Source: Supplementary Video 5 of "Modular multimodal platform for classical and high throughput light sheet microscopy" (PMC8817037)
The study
The authors build a modular light-sheet microscope that can image samples in three ways (Classic, Flow and Hybrid) and try it on zebrafish embryos and larvae, mouse embryos and 3D cell cultures.

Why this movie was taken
It is an example of time-lapse imaging in the Hybrid mode, where the fish is drawn into a thin plastic (FEP) tube, stopped under the objective and scanned in depth, with light sheets from both sides in turn. It shows the head of a zebrafish carrying arg2:mCherry, which labels macrophages (red filter). Age is not given, and no wound or drug is mentioned for this movie. Upper panel: autofluorescence (green filter; probably the gray) together with mCherry (probably the orange). Lower panel: the macrophage channel alone, in gray. Each frame is a maximum intensity projection over 300 µm (3 µm steps). There are 50 time points, one every 10 min; the clock reads hours:minutes, 00:00 to 08:10. Scale bar 100 µm.

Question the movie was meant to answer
Where are the labelled cells in the head, and what do they do over several hours?

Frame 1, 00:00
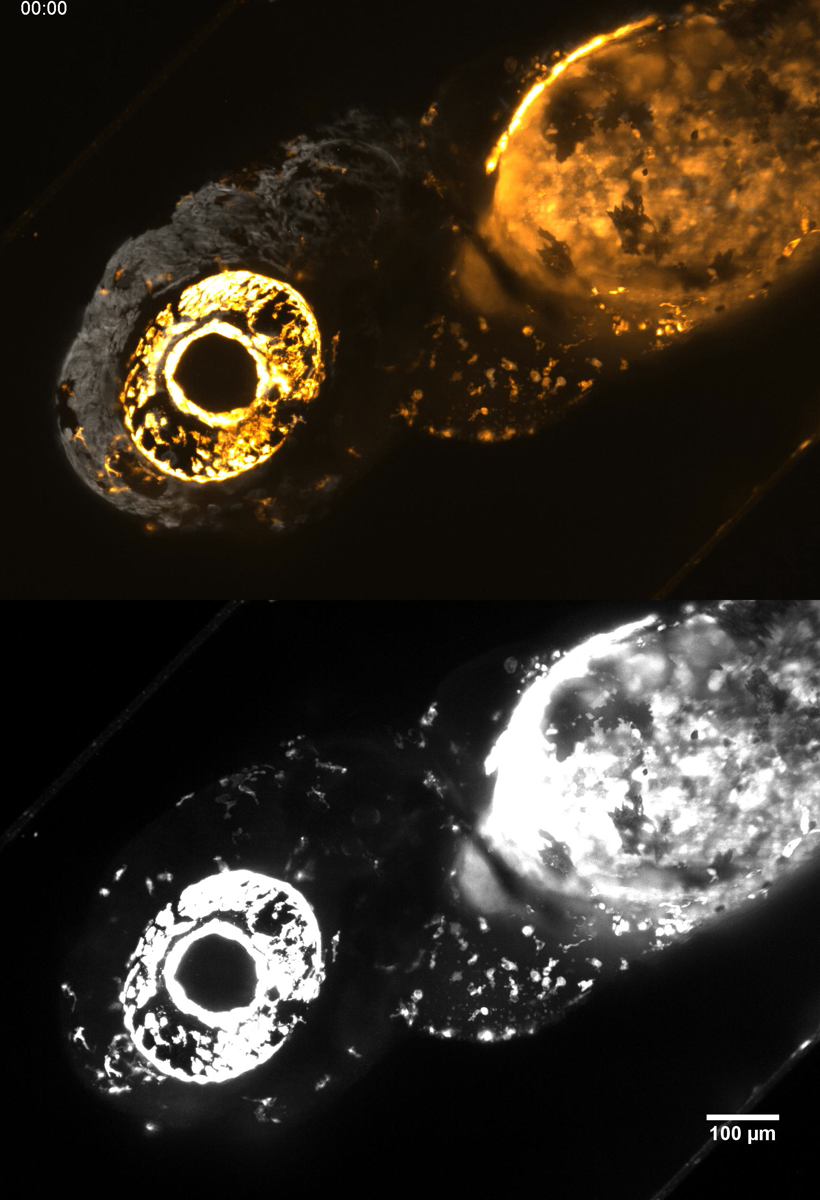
This is the head of a living zebrafish, with the front of its yolk, and arg2:mCherry picks out cells described as macrophages. Macrophages patrol tissue by extending protrusions, engulf debris and microbes, and change shape between crawling and resident surveying. Arginase 2 breaks down arginine, competing with nitric oxide synthesis for it, and is often linked to less inflammatory macrophage states. With no wound or drug mentioned, the eight hours should probe baseline behaviour: which cells stay, which travel.

Labelled cells are already spread through the tissue. Branched or elongated cells lie around the eye and over the head, a shape that fits surveying or crawling macrophages. A denser group of mostly compact, rounded cells, a few with short processes, occupies the bulge between eye and yolk, probably over the pericardium, and continues along the yolk margin. In another arg2 reporter line, resting larvae showed signal in skin ionocytes but none detectable in macrophages or neutrophils (PMC10163355). Some cells here could therefore be ionocytes or other leukocytes, and movement will be a useful test.

The ring around the dark lens is probably reflective iris and eye pigment cells, and the yolk glow is largely autofluorescence; neither should be counted as macrophages. Behind the eye, two faint discs, probably the otoliths, mark the ear. Melanophores mask the yolk as dark, ragged-edged patches. A single projection cannot yet show motility or depth.

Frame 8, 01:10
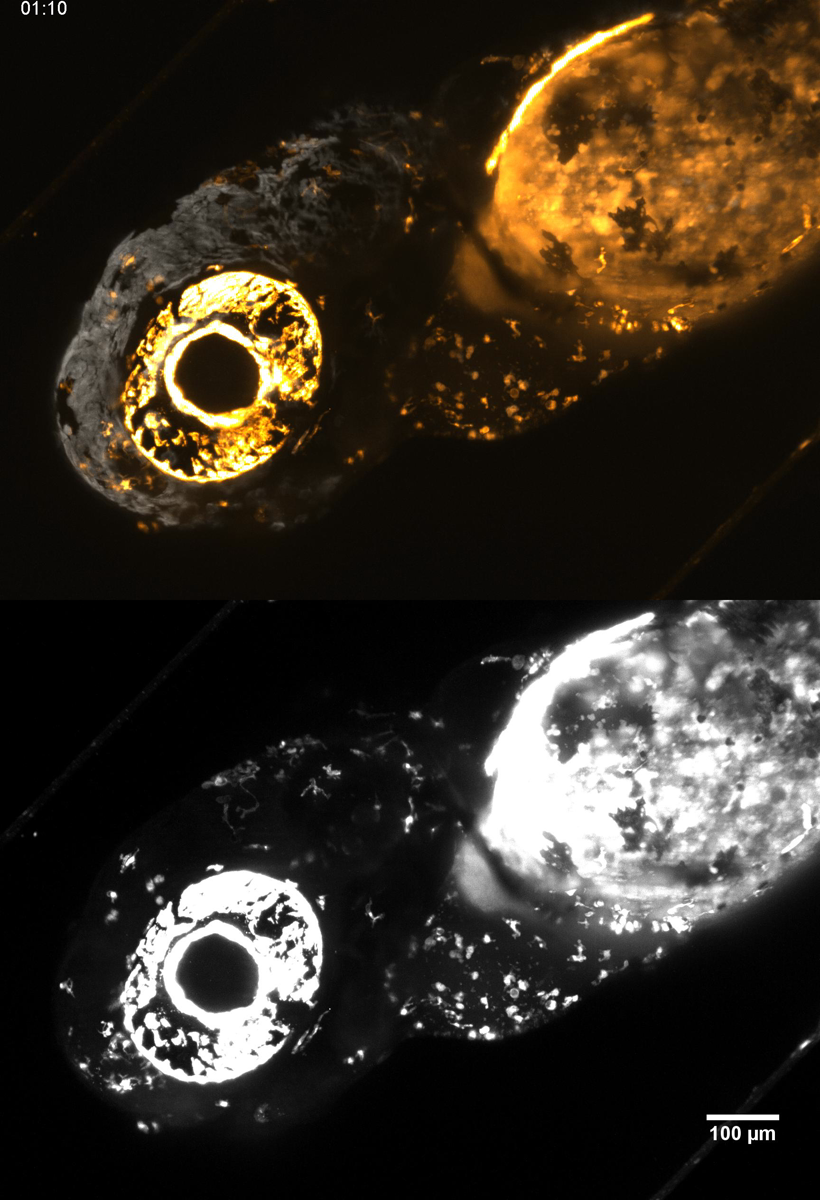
The labelled cells split at once into movers and stayers. Many change position and outline from one 10-minute scan to the next while the eye and yolk shift by only 1 to 3 µm, so this is cell migration and not drift of the fish. Above the ear and hindbrain, few cells keep both place and outline for an hour, and star-shaped cells form there. Such changes fit actin-driven protrusions probing the tissue, then contraction of the rear, though actin is not labelled.

Other cells hold their posts. A dimmer group of ring-like cells stays at the dorsal edge over the midbrain and sends out long, sinuous processes. In front of the eye, several compact cells, rounded by 00:30, stay within a few micrometres. A slender cell reaches one of their elongated neighbours by 00:50, and by 01:10 the two signals form a single star-shaped mass, a contact or an overlap in depth.

Between eye and yolk, cells alternate between compact and stretched forms and reshuffle, yet the region stays densely populated. That makes skin ionocytes, which are largely stationary, unlikely for the mobile cells; the rounded stayers and the yolk-margin cells remain ambiguous. Slender, branched cells also appear over the yolk.

No common destination emerges, which suggests patrol rather than recruitment to an injury.

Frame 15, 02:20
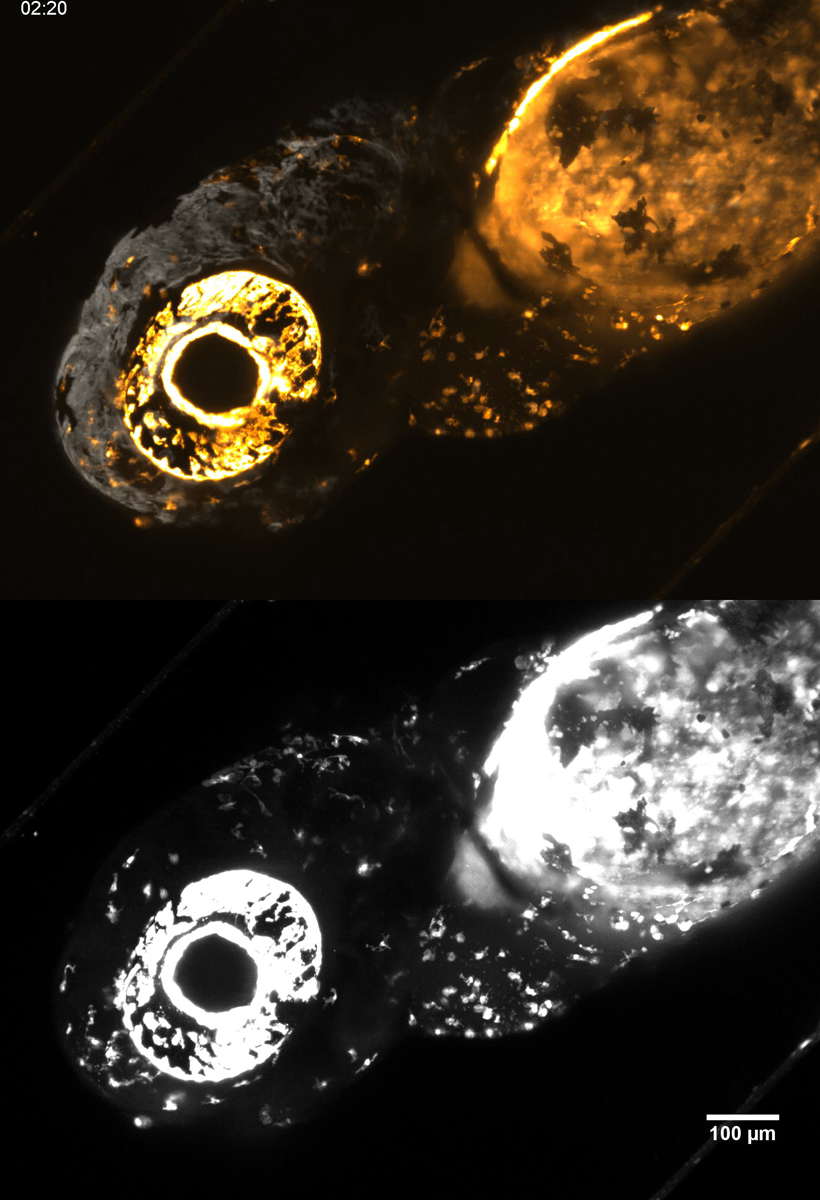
One macrophage now gives a clear example of travel: it creeps along the lower rim of the ear toward the eye. A bright cell behind the otoliths at 01:10 moves beneath them and lies between ear and eye by 02:00, covering about 90 µm in 70 minutes, or roughly 1.3 µm per minute. The position is followed at every scan, so this cell crawled in and did not simply rise from deeper tissue. It shortens, flattens and branches as it goes, as expected of a cell extending its front and pulling in its rear along a tissue boundary.

Behind the eye, what looks like one branched macrophage instead stays within a few tens of micrometres for the whole interval while its arms change shape. That fits local surveying, in which protrusions sample the surroundings with little net travel. Over the top of the head, other cells rearrange between scans, and several stretched or branched ones lie along the dorsal margin by 02:20.

Between eye and yolk, cells reshuffle without emptying the region. A rounded body at its ventral edge keeps its place, perhaps a sessile cell, although tissue seen edge-on hides movement toward or away from the viewer. Still no shared destination suggests recruitment.

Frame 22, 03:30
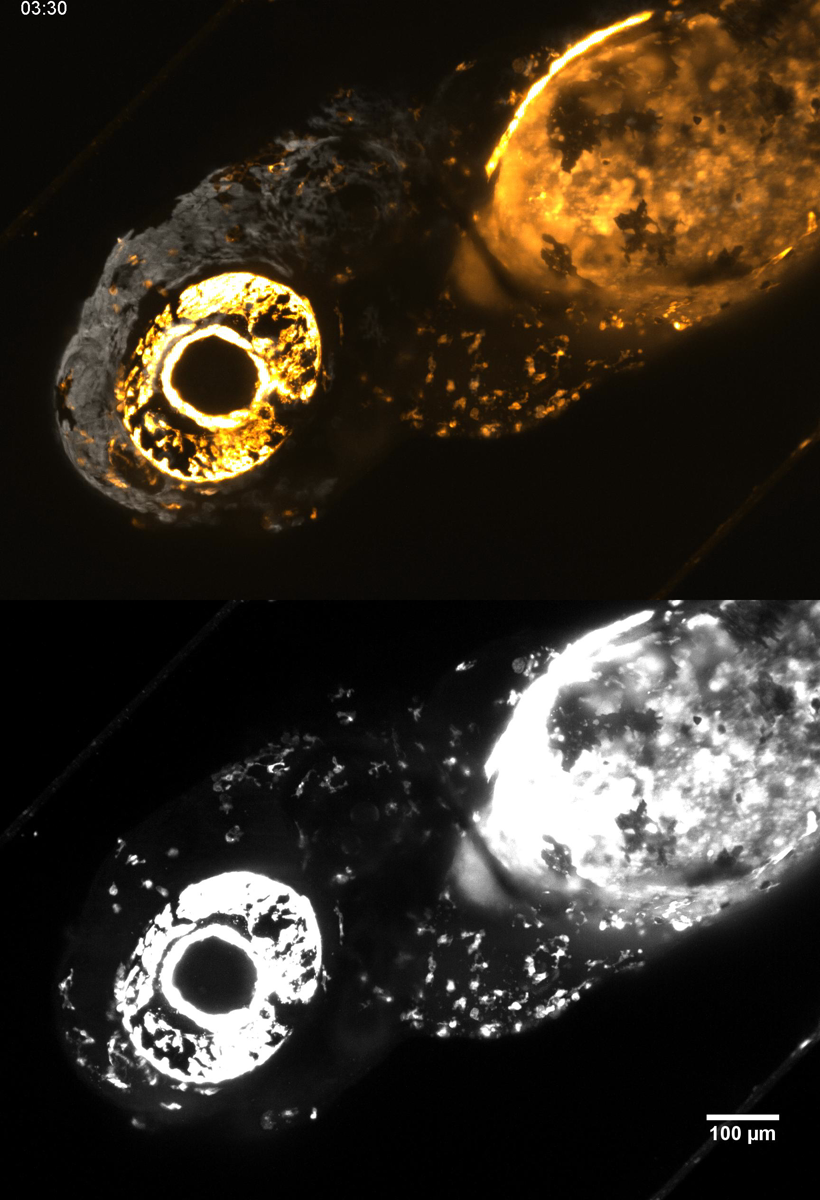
The macrophages shift between surveying and travelling, so these behaviours look like states a cell can enter rather than fixed types. The branched cell that had been surveying behind the eye curls up by 02:30, loses branches, and edges forward. By 03:20 it is probably the slender cell stretched along the eye's rear edge. The traveller beneath the ear does the reverse: it slows, steps back and forth, and gains only about 30 µm toward the eye. It is still there at 03:30, flatter and dimmer.

Over the midbrain, a beaded thread roughly 80 to 100 µm long runs from the dorsal group toward the eye at 03:00 and 03:10, then breaks up. Its ends lie where a ring-like cell and a compact cell already sat before 02:50, and a compact cell is again at the lower end by 03:30. Neighbouring cells stretching toward each other along one path explain this better than one cell crossing the distance, though the projection cannot separate them.

From 03:00, a bright branched cell also becomes conspicuous on the dorsal margin and slides along it by 03:30.

Between eye and yolk, cells keep reshuffling, many now stretched or branched, without converging on any site.

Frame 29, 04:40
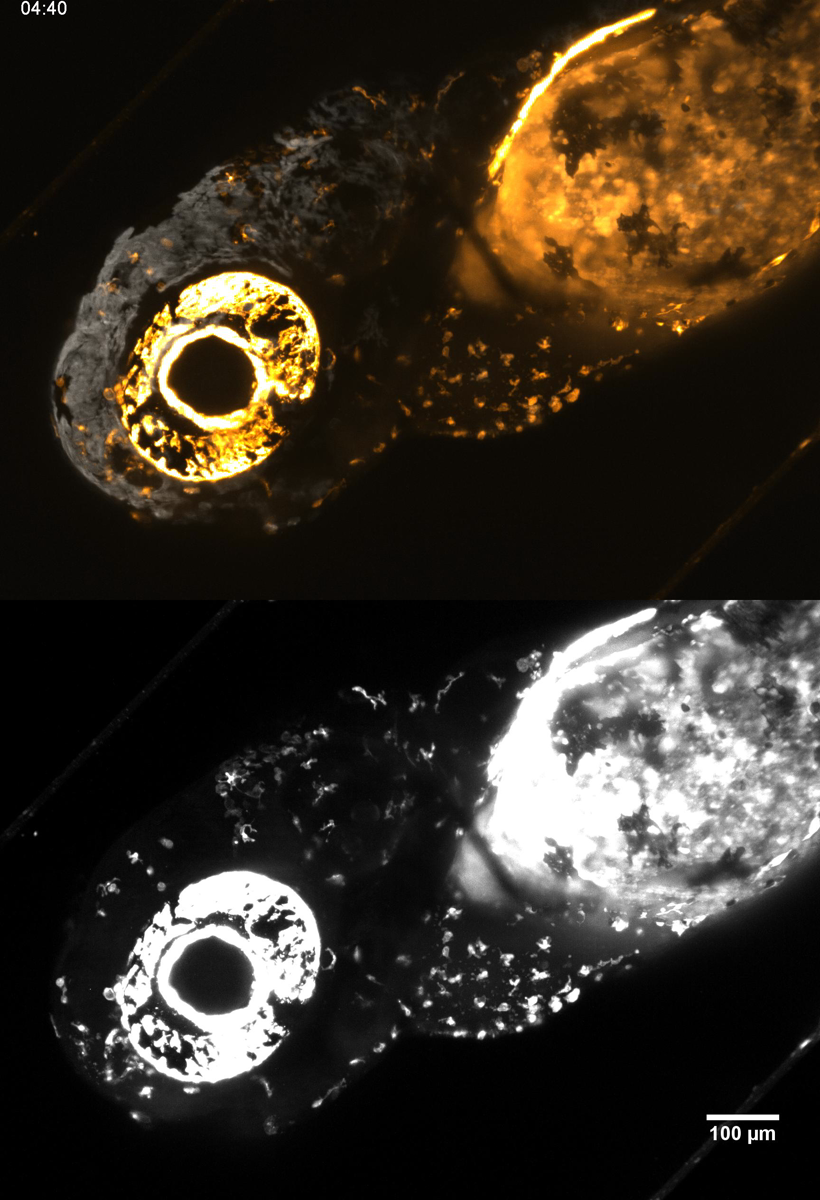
The macrophages now include clear long-distance travellers. The bright branched cell on the dorsal margin leaves it after 03:40 and crosses over the midbrain toward the eye, covering about 110 µm by 04:40 at close to 2 µm per minute. It stays branched while moving, so many arms do not by themselves mean a stationary, surveying cell.

Over the hindbrain margin, another cell becomes bright by 04:00, draws out into a sinuous thread of roughly 60 to 70 µm by 04:30, then shortens by 04:40. Its centre has advanced some 45 µm toward the yolk, so here extension goes with slow progress. Nearer the yolk, a slender cell lengthens and shortens along a faint curved outline, probably the pectoral fin bud, and may be using that surface as a path.

In front of the eye, a branched cell that came down from the dorsal side drapes its arms over one of the rounded, stationary cells by 04:30-04:40. This looks like inspection of one labelled cell by another, although contact is not proven.

Elongated cells now line the ventral head margin between eye and yolk, where few were visible at 03:30. The dense population there persists, and a few bright rounded cells at its edge hold their place. Recruitment to one site is still not evident.

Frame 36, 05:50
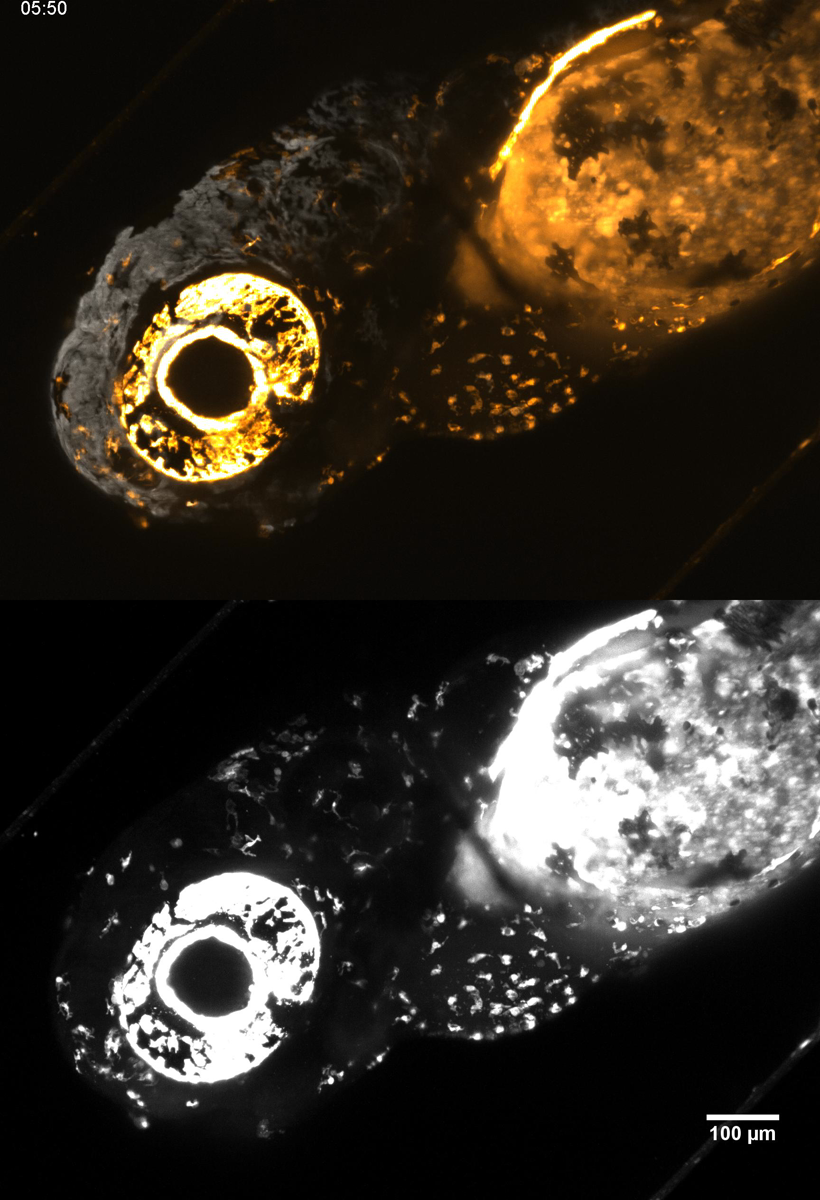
Several macrophages make real journeys in this interval. At the back of the head, the sinuous cell curls into a hook by 04:50 and reaches a branched neighbour by 05:00, having moved about 60 µm in 20 minutes. From 05:10 only one branched body is resolved there, so the two overlap or one has gone deeper. A third cell, on the curved outline near the yolk, stretches into a thread of roughly 90 µm that nearly meets them at 05:00, then shortens by 05:20-05:30. That reach is exploratory, while the first cell's was followed by travel.

Over the midbrain, a second bright branched cell leaves the dorsal group and descends about 100 µm toward the eye by 05:40. The earlier traveller probably continued to the eye's upper edge. Behind the eye, several small cells gather by 05:40-05:50; a curved cell at the eye's edge at 05:30 suggests that some crawled along this boundary. The gathering is local and too small to imply recruitment.

In front of the eye, the branched visitor leaves the first rounded cell and is wrapped around the next one by 05:20. Under the head, two cells on the ventral margin come together by 05:00 and remain a branched cluster.

Between eye and yolk, the population stays dense while cells trade branched for compact or comma-like shapes, and some edge cells also change outline.

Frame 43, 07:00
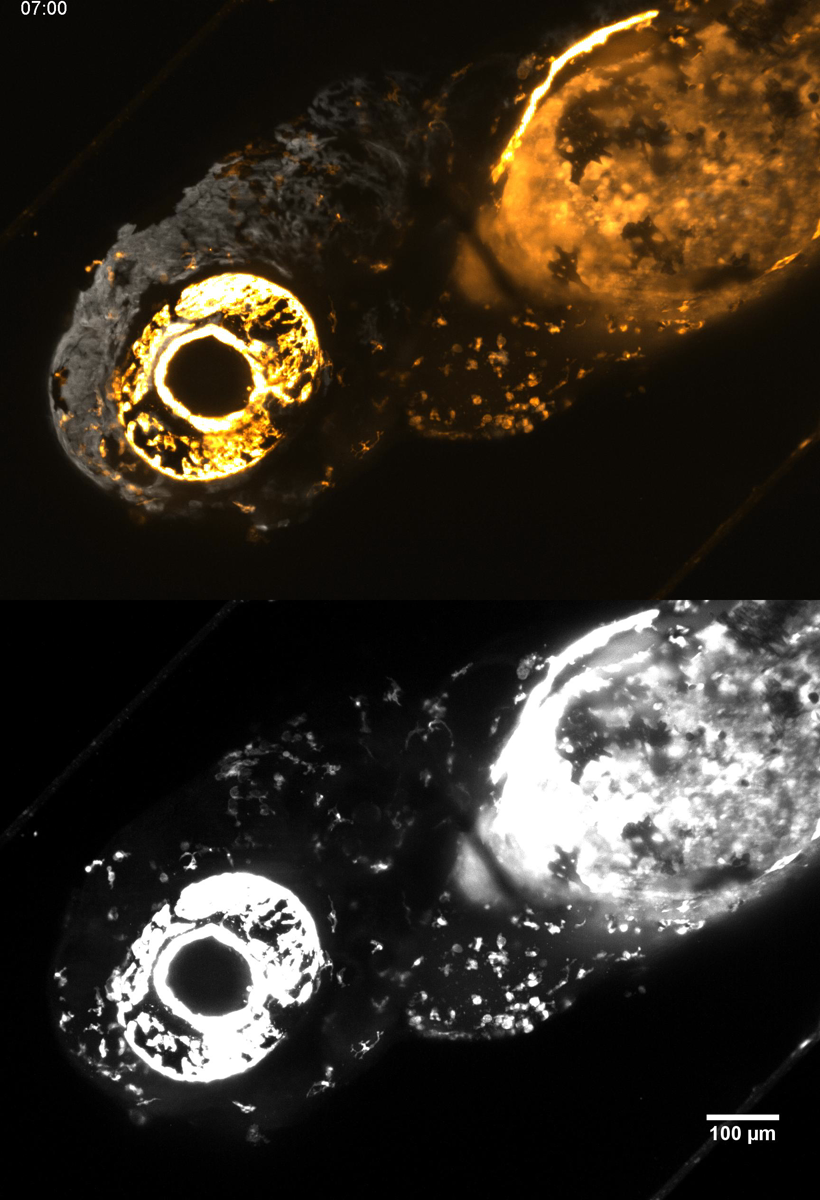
One macrophage uses the upper edge of the eye as its route. The bright bent cell above the eye does not vanish after 06:00: it flattens against the eye's border by 06:10 and crawls toward the front of the head, covering about 85 µm by 06:50 at roughly 2 µm per minute. It then slows and curves its arms beside a rounded, stationary cell at 07:00. A smooth tissue boundary probably guides it, though the surface it grips is not labelled.

Behind the ear, a branched cell draws out by 06:50 into a curved, hooked thread that is still there at 07:00. It lies between the ear, marked by its otoliths, and the faint outline of what is probably the pectoral fin bud. Star-shaped cells nearby change their arms with little net travel.

The small group behind the eye has thinned to one or two slender cells, which makes it a passing encounter rather than recruitment. Branched cells remain distinct under the head.

Between eye and yolk, the mix of compact and branched cells fluctuates without a lasting shift. A few cells are ring-like, perhaps around vacuoles holding engulfed material; no uptake is visible.

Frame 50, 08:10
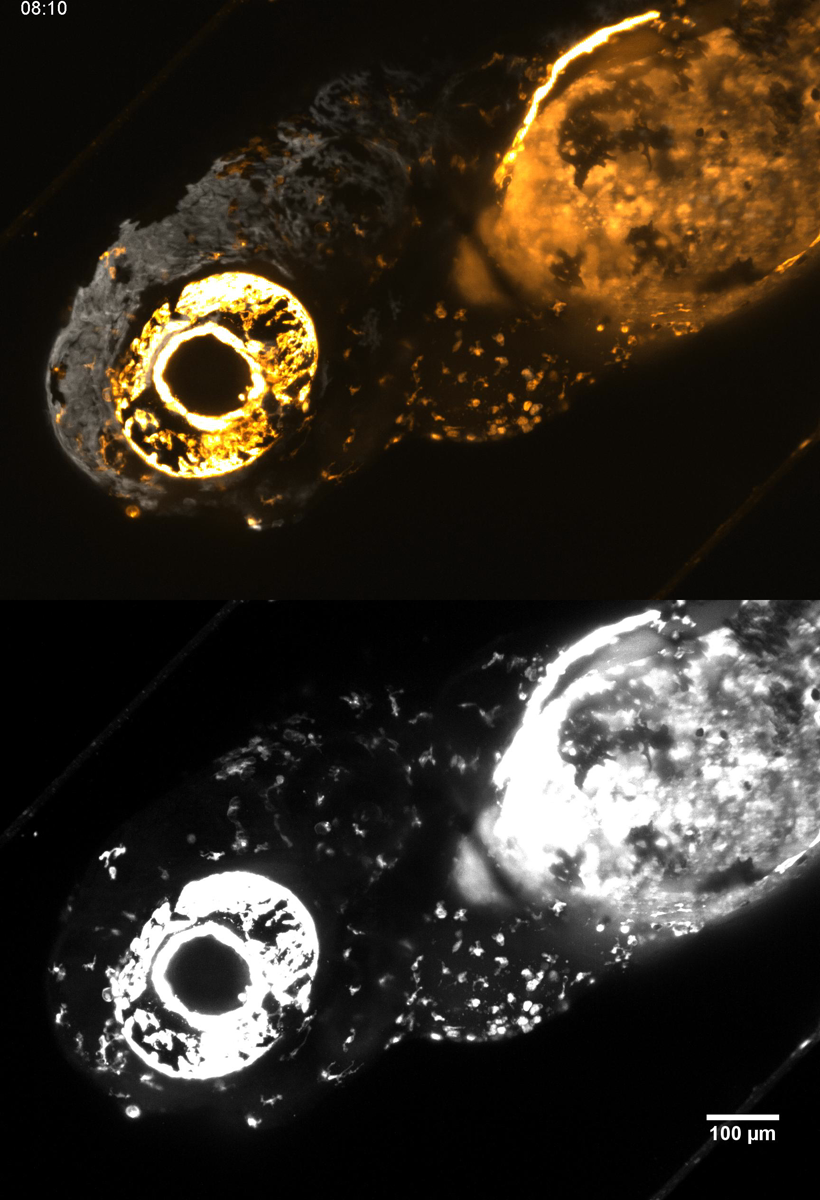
The macrophages end by meeting particular cells, not by converging on one site. The traveller above the eye reaches a rounded, stationary labelled cell, curls around it at 07:30-07:40, withdraws by 08:00 and leaves it intact. This looks like inspection without engulfment, although overlap in depth cannot be excluded. At the front of the head, a cell moves in beside two others; the three signals join by 07:30-07:50, and by 08:00 the lowest is separate again.

Over the hindbrain, the hooked thread still shows at 07:10 and breaks up by 07:20. Elongated chains of cells span the midbrain from 07:30. A thin labelled strand also crosses the edge of the dark lens from 07:10 to 08:00 and is gone by 08:10, probably a macrophage process in front of or behind the lens.

Beneath the eye, a faint round body at the lower margin, touched by a branched cell at 07:20-07:40, brightens and swells to a sphere of about 18 µm by 08:10. It may be a rounded macrophage or a dying cell. Farther back, a faint granular body that had stayed in place breaks up by 07:50, and a bright compact cell occupies its site from 08:00; clearance is possible but not shown.

Between eye and yolk the population remains dense and mixed in shape. Overall, the movie fits baseline surveillance, but does not test the macrophages' inflammatory state.

